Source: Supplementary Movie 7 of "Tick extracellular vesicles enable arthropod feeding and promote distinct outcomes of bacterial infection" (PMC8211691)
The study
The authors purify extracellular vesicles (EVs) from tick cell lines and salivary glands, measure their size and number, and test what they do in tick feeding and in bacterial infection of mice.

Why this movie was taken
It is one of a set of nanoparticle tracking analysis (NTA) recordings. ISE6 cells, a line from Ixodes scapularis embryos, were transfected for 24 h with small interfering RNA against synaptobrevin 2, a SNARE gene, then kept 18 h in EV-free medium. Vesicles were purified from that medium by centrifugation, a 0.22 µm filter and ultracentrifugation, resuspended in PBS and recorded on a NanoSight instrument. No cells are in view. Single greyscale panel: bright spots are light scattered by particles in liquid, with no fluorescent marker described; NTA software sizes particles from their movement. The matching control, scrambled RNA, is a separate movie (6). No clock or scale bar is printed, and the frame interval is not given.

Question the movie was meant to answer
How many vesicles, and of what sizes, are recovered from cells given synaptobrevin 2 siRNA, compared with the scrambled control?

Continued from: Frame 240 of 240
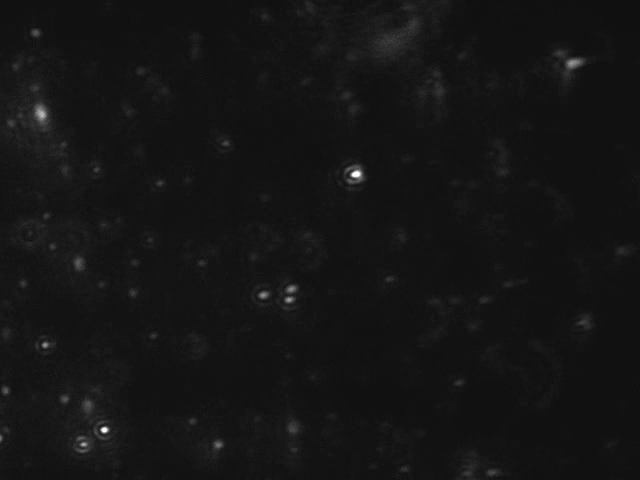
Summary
ISE6 tick cells had already released these particles, presumably mostly extracellular vesicles, before recording. In animal cells generally, vesicles escape when multivesicular bodies fuse with the plasma membrane or by budding from the cell surface; synaptobrevin 2 is a candidate SNARE for the fusion route. The movie shows only what was recovered, diffusing in buffer; times are frame numbers because no interval is given.

At frame 1, about a dozen strong scatterers lie among many faint ones. Through frame 240 they wander with no measurable common drift. A pair below the centre comes close, never merging, and separates (frames 112–131); the same two approach again by frame 240. Particles fade for a frame or two and return almost in place (frames 9, 138, 218), each on its own schedule, so field-wide illumination is not the cause; slower changes suggest exchange through focus. The brightest scatterers average about nine, rise to about fourteen near frames 141–150 and fall to about four only at frame 183, with no trend.

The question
The movie alone does not answer the comparison; it shows only that knockdown did not abolish particle recovery. At one detection level, about 93 particles per frame are visible here and about 176 in the scrambled control recording. The direction fits a lower yield, but two recordings of uninfected ISE6 preparations from the same paper differ more than tenfold at that level, so dilution and camera settings could produce a twofold gap. Sizes are probably mixed: among long tracks, mobility varies about threefold and slow particles tend to stay slow, although the spread is only modestly wider than chance for one size. A decision needs calibrated track-based sizing, knockdown efficiency, cell number, dilution and replicate preparations.

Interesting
First, particles persist after synaptobrevin 2 siRNA. Residual protein, surface budding or another SNARE could sustain release; Vamp33 is reported important for exosome release in this tick [PMC10854084], and VAMP-7 serves in a human cancer line [PMC10497535]. Carry-over or protein aggregates could also contribute. Persistence is certain; its cause is not. Measure knockdown protein, deplete both tick SNAREs, and compare detergent-treated and cell-free medium samples.

Second, slower-diffusing particles flicker more from frame to frame, here and in the scrambled control, while neighbours flicker independently. Turning of large or irregular particles, perhaps clumps, is a likely cause, with moderate confidence; tracking analysis cannot tell aggregates from large vesicles [PMC3760643]. Compare spherical beads of matched mobility and look for clumps by cryo-electron microscopy.

Third, close encounters mostly end in separation, suggesting little attraction in PBS, perhaps from surface charge or glycans. Confidence is moderate, since many may be overlaps at different depths, and the last approach is unresolved. The split outline of the central particle is no evidence of a doublet, because other particles and the control show the same shape. Measure zeta potential and repeat with divalent cations or glycosidase.

